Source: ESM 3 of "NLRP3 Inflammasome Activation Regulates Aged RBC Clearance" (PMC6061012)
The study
The authors incubate human monocytic leukemia THP-1 cells, pretreated with PMA for 48 h, with human red blood cells (RBCs) prepared in different ways. They ask how the cells handle the RBCs and whether the NLRP3 inflammasome is involved.

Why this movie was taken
It is one of three live-imaging movies comparing untreated RBCs, RBCs coated with IgG anti-D antibody, and RBCs of a suspected Rhnull/Rhmod donor. The file caption does not name the condition. From the order in the text this is probably the IgG-coated sample, but that is not certain. About 10,000 THP-1 cells were plated in a 35-mm dish, 100,000 RBCs were added, and selected fields were imaged on a DeltaVision system at 37 °C in 5% CO2 for 30 min. It is a single greyscale transmitted-light panel; no fluorescent marker is described. The frame interval is not stated (181 frames; about 10 s if they span the full 30 min). A scale bar is at lower left and a small time stamp is at the bottom, both hard to read.

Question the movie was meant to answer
How do the THP-1 cells and RBCs interact over the recording, and are any RBCs engulfed?

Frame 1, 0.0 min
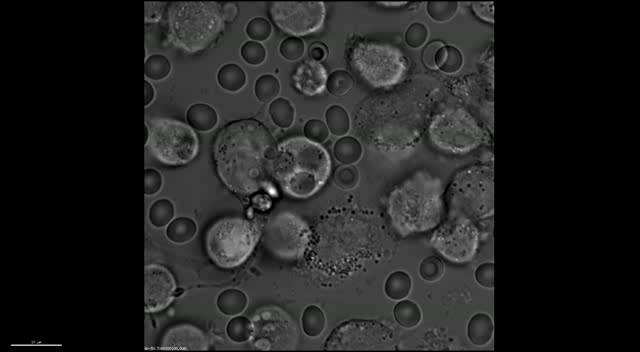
PMA has pushed these monocytic THP-1 cells toward a macrophage-like state, in which they adhere, spread and become more phagocytic. They are now sharing the dish with human RBCs, which have no nucleus and cannot crawl, so any active capture must come from the THP-1 cells. If the RBCs carry anti-D IgG, as is probable here, Fcγ receptors should bind the antibody; in other work PMA-treated THP-1 cells took up anti-D-coated RBCs mainly through FcγRI (PMC9749970). In mouse macrophages Fcγ receptors signal through Syk and raise a membrane cup around IgG-coated human RBCs within 2-3 min (PMC7948798). The experiment asks whether contact leads to that engulfment.

The THP-1 population is mixed at the start: some cells are rounded, others are flattened with dark granules or droplets gathered at their margins, and one near the lower left has a thin process. Most RBCs lie free as smooth, intact discs or ovals, with no general lysis. A few touch or overlap THP-1 cells, but a single focal plane cannot separate binding from chance contact. In the central cluster, a rounded cell holds one sharply rimmed round compartment of about RBC size and, above it, a more diffuse round area. The sharp one could be a vacuole or an RBC swallowed before filming, and the diffuse one could be the nucleus. The refractile body beside it may be a dying cell fragment or a distorted RBC. No uptake can be claimed yet.

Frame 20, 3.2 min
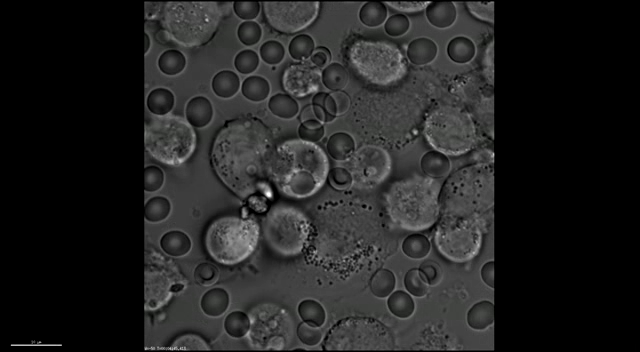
No RBC is visibly engulfed in these three minutes; the RBCs mainly settle while the THP-1 cells remodel their edges. More RBCs have reached the focal plane, several first appearing edge-on and then lying flat. One arrives this way between THP-1 cells on the right, and others now overlap above the central cluster. That is passive sedimentation and tumbling, which raises the chance of contact. A rounded cell larger than an RBC also appears beside the vacuolated cell at about 1 min, probably settling from above.

The clearest active change is in the lower-left THP-1 cell, which goes from a smooth, round outline to a ragged, spread one as its thin process fades, consistent with actin-driven ruffling. The small granular cell near the top bulges toward a neighbouring RBC and stays beside it, possibly early adhesion, but no cup is resolved. The vacuolated cell keeps its large lower compartment while granules shift around it, so its origin remains unresolved.

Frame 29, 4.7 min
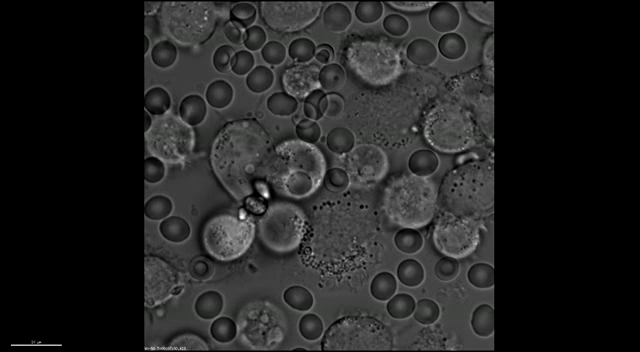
The THP-1 cells continue probing with their edges, but no RBC is visibly engulfed. The rounded cell at the left margin, smooth-edged at 3.2 min, puts out fine, fringe-like projections along its lower side. The ragged lower-left cell also keeps changing its border, beside an RBC with a ring-like centre. Both are probably actin-driven filopodia or ruffles, which in macrophages sample the surroundings and can catch targets.

Most RBC contacts prove loose. The RBC that overlapped the vacuolated cell near the bottom moves clear of it, and overlapping RBC pairs nearby separate, so those overlaps were not firm adhesion or stable agglutination. Another RBC arrives near the top edge-on at about 4.0 min and tips flat, showing that settling continues. By contrast, RBCs beside the small granular cell, the central vacuolated cell and the lower-left cell hold their places while free RBCs drift. That fits tethering, perhaps through Fcγ receptors if IgG is present, but trapping between neighbours or adhesion to the dish could also explain it.

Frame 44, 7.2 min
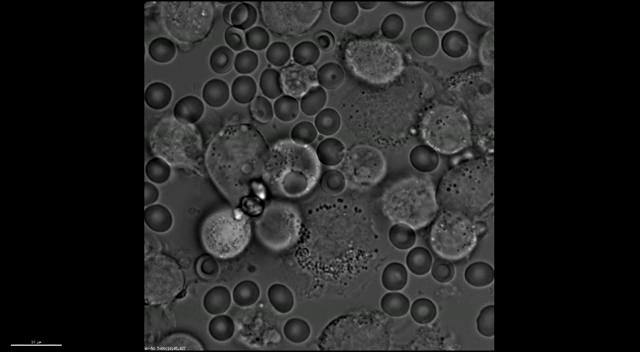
RBCs are now packing around the small granular THP-1 cell near the top, but none is visibly engulfed. The oval RBC below its left side moves up and presses lengthwise against it, and the cell keeps a pointed edge toward the RBC on its other side. The resulting partial ring resembles a rosette, as expected if Fcγ receptors hold IgG-coated RBCs. Crowding could do the same, because RBCs are still settling: one tips from edge-on at 6.0 min to flatter beside it. No membrane cup is resolved.

The THP-1 cell at the left margin is the most active. It briefly raises a pointed projection between two RBCs at about 6.3 min, then shifts inward with a thicker fringe facing the pear-shaped cell. This is probably actin-driven protrusion, and it is not aimed only at RBCs.

The vacuolated cell near the bottom loses its round outline and becomes lumpy, through spreading, blebbing or a focus change. The central cell's large compartment persists, without evidence of new uptake.

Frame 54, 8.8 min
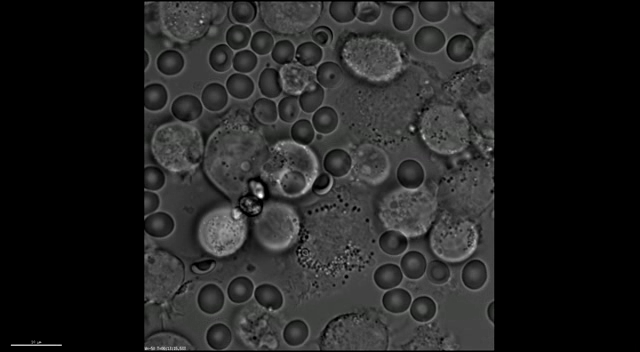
Two RBCs touching THP-1 cells are now tilted or bent, but neither is visibly engulfed. The RBC between the lower-left ragged cell and the bright rounded cell tips within the first half-minute, and ends nearly edge-on with a cup-like profile. Late in the interval, the ring-centred RBC beside the central vacuolated cell turns into a narrow crescent against that cell's margin. THP-1 cells may be anchoring and pulling on one edge of each RBC, as Fcγ receptor-driven adhesion could do, but passive tipping would look similar. No membrane closes around either.

The pear-shaped cell opens a new ruffling front at its upper margin, probably driven by branched actin. The left-margin cell meanwhile loses most of its fringe and rounds up, so its protrusion was transient. RBCs still surround the small granular cell.

The printed clock appears to run from 10:45 to 13:15, or about 15 s per frame, so earlier times and rates based on 10 s need correcting.

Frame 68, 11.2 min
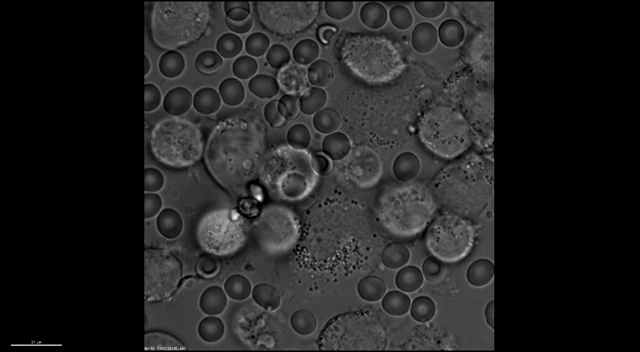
The lower-left THP-1 cell makes the clearest reach toward an RBC so far, but no engulfment is resolved. Its ragged edge extends a thin, hooked process that touches or nearly touches the neighbouring RBC by about 9.7 min and stays there. This is probably an actin-based filopodium or a folded ruffle, which in other macrophages can start an Fcγ receptor cup (PMC7948798). The RBC tips back from edge-on to a ring-centred face, so its earlier tilt was reversible.

The bent RBC beside the central vacuolated cell also recovers: it opens to a ring-centred face at about 9.2 min, slides up along that cell's margin, then tilts again and overlaps the margin as a crescent from about 11.0 min. That suggests a movable attachment, though a single plane cannot exclude simple overlap. The cell's sharp compartment persists.

Elsewhere, contacts remain loose: RBCs around the small granular cell rotate and rearrange, weakening the case for a firm rosette, and two RBCs move off a THP-1 cell on the right. The pear-shaped cell's ruffling front recedes, leaving small vesicles near that edge, possibly macropinosomes.

The clock now reads about 16:45, supporting 15 s per frame.

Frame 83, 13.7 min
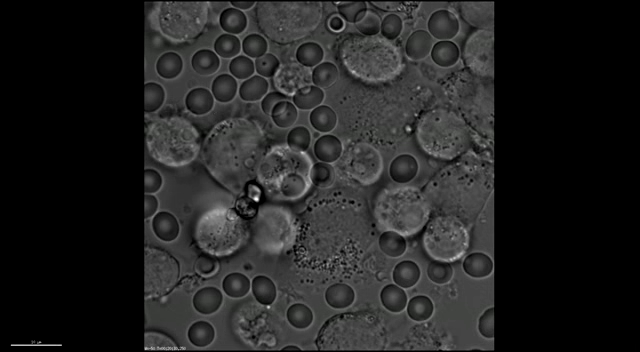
The left-margin cell switches the side on which it probes, but no RBC is visibly engulfed. By 11.7 min it holds a thin, straight process on its lower side, facing open space. This shortens to a stub by 12.3 min and is gone soon after, while irregular folds build along the opposite edge, facing the RBCs. Actin-based protrusion has probably retracted at one site and started at another, without clear evidence that RBC contact triggered it.

The hooked process of the lower-left cell lasts throughout, growing more beaded, and its RBC tilts without leaving, which strengthens the case for a tether. The RBC against the central vacuolated cell overlaps its margin for the whole interval, nearly 4 min by the clock and longer than a 2-3 min IgG-driven cup takes in mouse macrophages (PMC7948798). It stays crescent-like until about 13.3 min, then turns to show a ring-centred face, so its bend was tilt or reversible deformation.

Inside the vacuolated cell, granules spread over the diffuse upper area, while a second RBC-sized round compartment gains an outline at the side facing the pear-shaped cell from about 12.8 min. No RBC enters there. It holds a small round body like a nucleolus, so it may be the nucleus turning into focus.

Near the top, a small crescent-shaped body becomes a compact ring, perhaps a turning spherocyte or RBC fragment.

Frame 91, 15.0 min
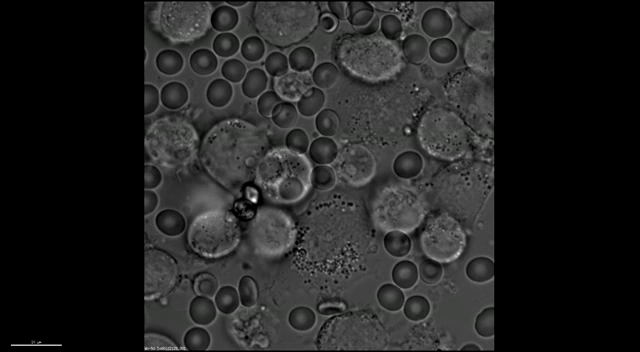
A further rounded body appears among the THP-1 cells, but no RBC is visibly engulfed. In the open space between the left-margin, pear-shaped and bright rounded cells, a broad, blurred glow strengthens from about 13.7 min. Blur without any outline places it above the focal plane, so a THP-1 cell is probably settling there or sliding off the bright rounded cell, which dims at the same time.

Near the bottom, a free RBC tips from a near-oval face at about 14.2 min to edge-on by 14.8 min, while moving against the upper margin of a granule-rimmed THP-1 cell. Its biconcave profile is intact and no cup rises around it, so it probably drifted and tumbled there, although receptor capture is possible.

The lower-left RBC turns and shifts down among neighbouring RBCs, but it ends against the tip of the beaded process, so the weak tether probably persists.

The left-margin cell spreads its projections, thickening those on top and adding some on the side below the pear-shaped cell by 15.0 min. Such probing is probably exploratory actin protrusion.

The central vacuolated cell rounds out where an RBC had indented it, and its newer compartment becomes clearly rimmed, through refocusing or movement inside the cell, since no RBC is seen entering. The small ring near the top turns back to a crescent, supporting a rotating body.

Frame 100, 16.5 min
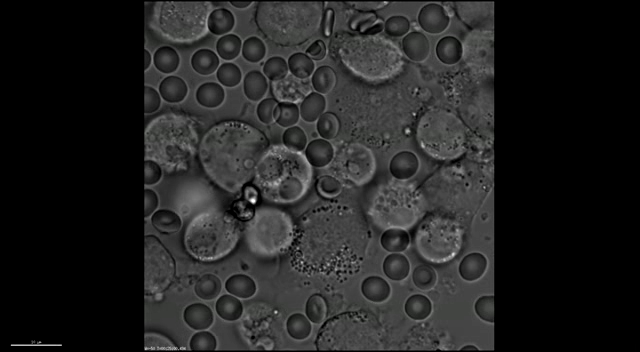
The blurred body between the left-margin, pear-shaped and bright rounded cells keeps growing brighter and wider, consistent with a further THP-1 cell coming down into the gap, while no RBC is visibly engulfed. The RBC that had come against the granule-rimmed cell near the bottom rolls from edge-on to face-on by about 16.0 min, then moves off beside another RBC, so that contact was loose rather than a capture.

The lower-left cell's beaded process still reaches, or nearly reaches, its ring-centred RBC, which keeps its place while the neighbouring RBCs pivot. A weak attachment probably persists, but no cup forms. The ragged cell itself becomes more angular.

The RBC between the central vacuolated cell and its smaller neighbour leaves the margin, shifts down and takes a cup-like profile by 16.0 min, through tilt or deformation. The vacuolated cell keeps its sharp lower compartment and the newer one beside the pear-shaped cell, with no RBC entering.

The left-margin cell develops deeper folds on its lower side, probably ruffling. Near the top, overlapping RBCs tip into a short edge-on stack, resembling rouleaux, while the small crescent-shaped body moves down against an RBC beside the small granular cell.

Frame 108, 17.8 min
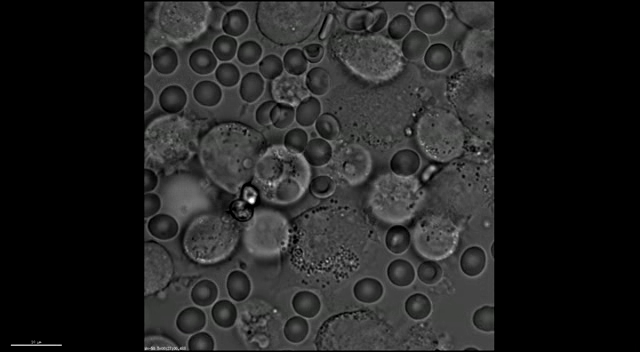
The THP-1 cells keep probing and the RBCs keep reorienting, but none is visibly engulfed. The left-margin cell is the most active: fine projections come and go along its lower side, while a feathery fringe extends to the pear-shaped cell's margin by 17.7 min. This is probably actin-driven ruffling, again reaching toward neighbouring THP-1 cells rather than enclosing an RBC. Just below it, the blurred, arriving cell now fills most of the gap between its neighbours.

The lower-left cell regains a rounder edge, and its RBC turns from ring-centred to a fuller face and sits clear of the process by about 16.8 min. The beaded process itself keeps its length, so the tether has probably let go rather than pulled the RBC in.

The RBC beside the central vacuolated cell sits off the margin for much of this interval and alternates between ring and cup profiles, which fits rocking better than progressive uptake. Near the top, the edge-on stack opens into overlapping discs, arguing against firm agglutination. The small crescent-shaped body stays against its RBC.

A bright, elongated body appears between THP-1 cells on the right by 17.8 min, perhaps an RBC settling edge-on.

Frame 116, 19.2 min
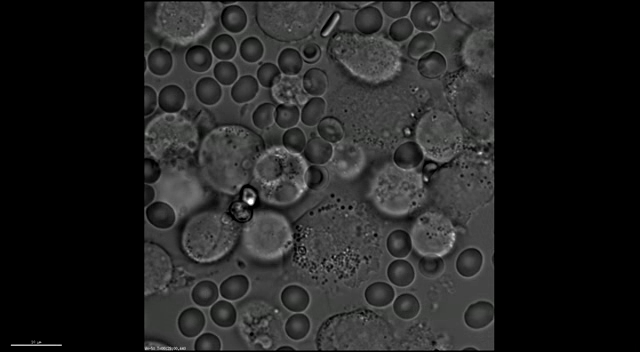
The RBC beside the central vacuolated cell makes the closest contact of this interval, but engulfment is still not shown. It shows a ring profile at the cell's edge at first, flattens by about 18.5 min, then shifts sideways until it overlaps the cell's margin by 19.0 min. Receptor adhesion or drift over the edge could explain this. No cup is resolved, and both round compartments stay where they were before this contact.

The arriving cell between the left-margin and pear-shaped cells grows less blurred and gains an outline by 19.2 min, so it has probably come down nearer the dish, wedged among its neighbours.

Among the THP-1 cells on the right, the bright rod loses brightness and ends as a small, dark-rimmed body in the cleft between them. An RBC may be turning or being squeezed there, or the body may be a fragment; uptake is possible but unproven. Another RBC slides against the lower edge of the rounded THP-1 cell nearby and looks paler, probably from tilt or focus rather than lysis.

The left-margin cell replaces its feathery fringe with a thin sheet and a fine spike, probably renewed actin protrusion. Near the top, the overlapping RBCs separate, again indicating weak attachment.

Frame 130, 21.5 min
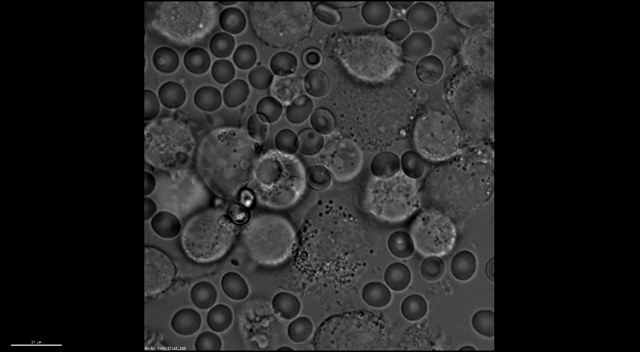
The RBCs in close contact with THP-1 cells come free again, so these contacts have not progressed to engulfment. The small dark-rimmed body in the right-hand cleft opens from an edge-on crescent into a full disc by 21.5 min, beside another RBC on the rounded THP-1 cell's upper margin. It was therefore most likely an intact, tilted RBC, not the fragment or possible uptake I suggested. The RBC overlapping the central vacuolated cell moves off by 20.0 min and settles against the smaller neighbour, keeping its ring profile. The vacuolated cell gains no compartment. The pale RBC below the right-hand THP-1 cell also moves clear as an intact disc, further against lysis. A new contact forms instead at the pear-shaped cell, where an RBC comes to lie tilted against its shoulder from about 20.5 min.

The left-margin cell loses its sheet and spike, probably by actin retraction, and shows dark-rimmed round vesicles well below RBC size where it had been ruffling. They are probably macropinosomes, which form when adjacent ruffles meet and seal (PMC8355319). The large flat cell keeps reshaping its thin lower fringe while its dark granules, possibly lipid droplets or lysosomes, shift inside it. The smaller neighbour sharpens and looks wider, through spreading or focus.

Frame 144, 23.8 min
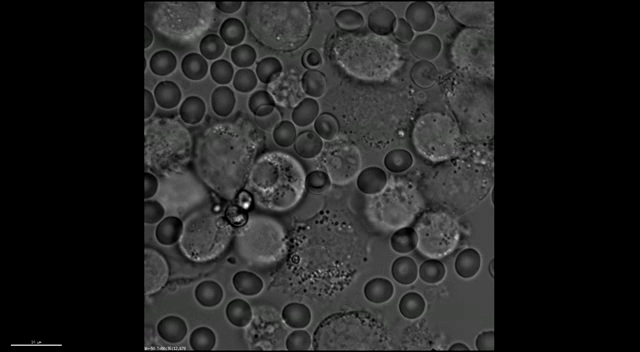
The THP-1 cells extend fresh membrane, but no RBC is visibly engulfed. The closest case is the RBC on the pear-shaped cell's shoulder: it lies nearly edge-on there until about 22.8 min, then slides off beneath another RBC as a pale disc. A ragged front opens where it had been by 23.8 min, so the ruffle follows the RBC's departure and does not enclose it. The cell that came down beside the left-margin cell raises bright surface folds at about 22.5-23 min, showing it is alive and active. From about 22.7 min the large flat cell also spreads thin sheets at its lower-left edge and toward the central vacuolated cell. These are probably actin-driven ruffles and lamellipodia. The lower-left cell's beaded process lengthens into a straight strand that ends in open space.

The two RBCs on the rounded right-hand THP-1 cell separate; the smaller leaves, while the larger shifts along and stays touching the margin. Just below, another RBC drifts onto the neighbouring granular cell and overlaps its edge by 23.8 min, without a resolved cup. The RBC wedged beside the vacuolated cell stays put but changes from a ring to a darker, eccentric cup profile, consistent with tilt or deformation; the vacuolated cell gains no clear compartment. An RBC at upper right fades but keeps its outline, so focus or tilt is likely, though haemoglobin loss cannot be excluded.

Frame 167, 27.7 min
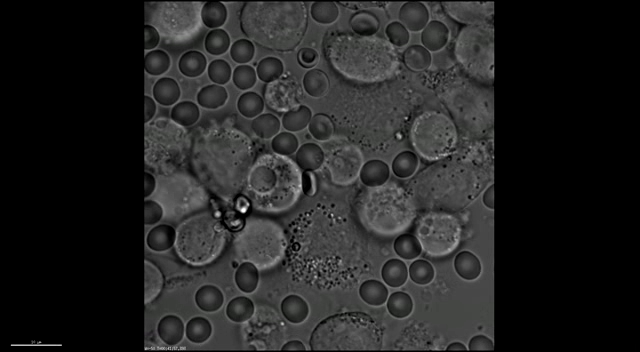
The RBC wedged beside the central vacuolated cell makes its closest contact yet, but no RBC is visibly engulfed. It turns full-face against the cell at 24.5 min, tilts progressively, is nearly edge-on by about 26.5 min and stands along the cell's margin to 27.7 min. Adhesion, perhaps through Fcγ receptors, could hold it there, though pressure between neighbours could do the same. No membrane rises around it, and the cell's round compartments were there before this contact; the lower one loses its clear rim as granules gather over it.

On the right, the granular THP-1 cell keeps an RBC overlapping its edge, puts out small projections on its far side and shows two small, clear compartments from about 25 min. These are much smaller than RBCs, so probably vacuoles or macropinosomes, not uptake. Another RBC slides over the left-margin cell's edge around 25.2 min and then mostly clears it. The late-arriving cell below the left-margin cell shows its first bright droplets by about 27.2 min.

The faded RBC at upper right regains contrast, which argues against the haemoglobin loss I left open.

The clock appears to run from about 36:12 to 41:57, so this interval lasted nearly six minutes.

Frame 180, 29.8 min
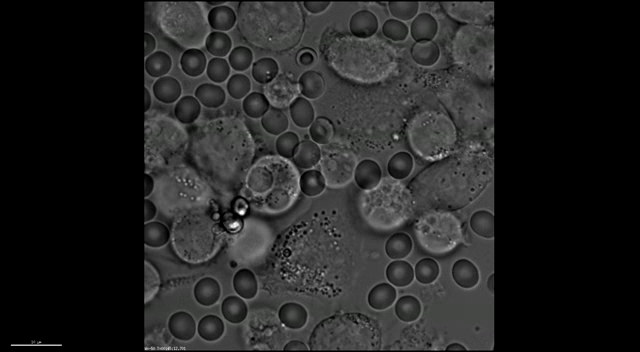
The movie nears its end with its RBCs still outside the THP-1 cells. The RBC standing edge-on against the central vacuolated cell tips back within about a minute and stays a full, intact disc between that cell and its smaller neighbour, so its closest contact was reversible tilting, not the start of a cup. The RBC overlapping the granular cell on the right also slips clear. The vacuolated cell's lower compartment becomes distinct again, with no RBC seen entering.

The THP-1 cells keep remodelling. The pear-shaped cell's ragged front smooths by 29.8 min, probably by actin retraction. The cell below the refractile body narrows, brightens and loses granule detail, suggesting rounding up off the dish, while the large flat cell spreads a fringed veil beside it. Bright vesicles or droplets become prominent and move about in the cell that came down below the left-margin cell, and the rounded right-hand cell looks more vacuolated; focus may contribute.

By the clock, about 45 minutes show loose, reversible contacts and no demonstrable uptake, though RBCs swallowed before filming remain possible.

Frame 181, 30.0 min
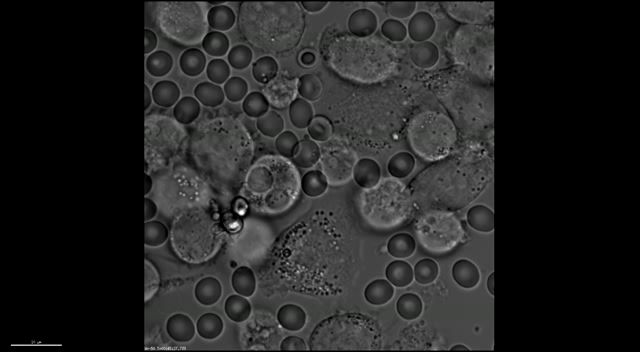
Little changes in this last 15 s step by the clock, and no RBC is engulfed. The RBCs jostle by a fraction of their diameter, and the one between the central vacuolated cell and its smaller neighbour stays an intact disc and sits slightly clearer of the vacuolated cell's margin. That cell keeps both large compartments and gains no third. The small granular cell holds a sharp edge against the RBC on its right, a contact probably kept by adhesion or crowding, without a cup around it.

The bright droplets in the late-arriving cell shift slightly without a clear change in number, through organelle movement or a small focus change. The rounded right-hand cell remains foamy, so its vacuolated look is not just a single-frame focus effect.

The movie thus ends with motile THP-1 membranes and loosely held RBCs. Without a label or depth, it cannot show whether Fcγ receptors were engaged, or exclude uptake before filming.

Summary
PMA-treated THP-1 cells adhere and use actin-driven edges to probe, whereas RBCs settle and tumble passively. If IgG coats the RBCs, Fcγ receptors could tether them and drive engulfment; neither step was labelled here. Times follow the printed clock, which reaches 45:27 at the frame labelled 30.0 min.

At the start, rounded and flattened THP-1 cells lie among scattered RBCs. By 13:15 more RBCs have settled, and several surround the small granular cell. From about 14.5 min the lower-left cell holds a hooked process at or near an RBC, probably a weak tether that is lost by about 25 min. From about 20 min a further body, probably a THP-1 cell, comes down into the gap below the left-margin cell; it ruffles near 34 min and shows bright droplets from about 41 min. An RBC beside the central vacuolated cell repeatedly tilts, overlaps its margin and stands edge-on near 40-42 min, then returns to a full disc. Meanwhile the left-margin and pear-shaped cells extend and retract ruffles. At the end RBCs remain intact and loosely arranged, some still beside the same THP-1 cells.

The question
The movie answers partly. THP-1 cells and RBCs interact mainly through loose, reversible contacts, with a few persistent neighbours and one probable tether. I saw no RBC being engulfed: no cup closed and no RBC outline moved inside a cell. The frames labelled 8.8, 16.5, 21.5 and 30.0 min show the key case, the RBC position beside the central vacuolated cell, which changes from crescent to cup to ring to full disc outside the cell. One overlap there lasted over six minutes, whereas mouse macrophages form cups around IgG-coated human RBCs in 2-3 min (PMC7948798). Cultured PMA-treated THP-1 cells can take up anti-D-coated RBCs (PMC9749970), so these cells may be slower or the coating weak or absent. The two companion movies also show RBCs touching or crowding THP-1 cells without visible entry, so contact alone does not identify the condition. The sharp lower compartment in the central cell was already there at 0.0 min, so earlier uptake remains possible. One focal plane, no label and an unconfirmed RBC condition prevent conclusions about Fcγ receptors, slower uptake or the NLRP3 inflammasome.

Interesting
First, the central vacuolated cell ends with two near-RBC-sized compartments, but only the lower was sharp at the start. The other gained its outline between about 19 and 23 min, without an RBC entering, while a diffuse area nearby was lost under granules. The lower one could be a vacuole or an RBC swallowed before filming; the later one has a nucleolus-like inclusion and may be the nucleus coming into focus. Filming from RBC addition with pHrodo-labelled RBCs, a nuclear dye, z-stacks and haemoglobin absorption imaging would separate them.

Second, a few RBCs show cup-like profiles, and a small body near the top alternates between crescent and ring. Tilt is likely for the larger cells; the small body may be a spherocyte or fragment. Because stomatocytes and spherocytes are reported in Rhnull blood (PMC6305262), these shapes would bear on the unnamed condition, but confidence is low. Blinded shape counts of each RBC sample alone, plus scanning electron microscopy, could test this.

Third, one large flat cell carries many dark granules, which are widely rearranged by the end, while its neighbours have few. They are possibly lipid droplets or lysosomes, suggesting uneven differentiation after PMA. The heterogeneity is clear; the identity is uncertain. BODIPY and LysoTracker, combined with CD11b staining and single-cell uptake scoring, could test whether such cells differ in phagocytosis.

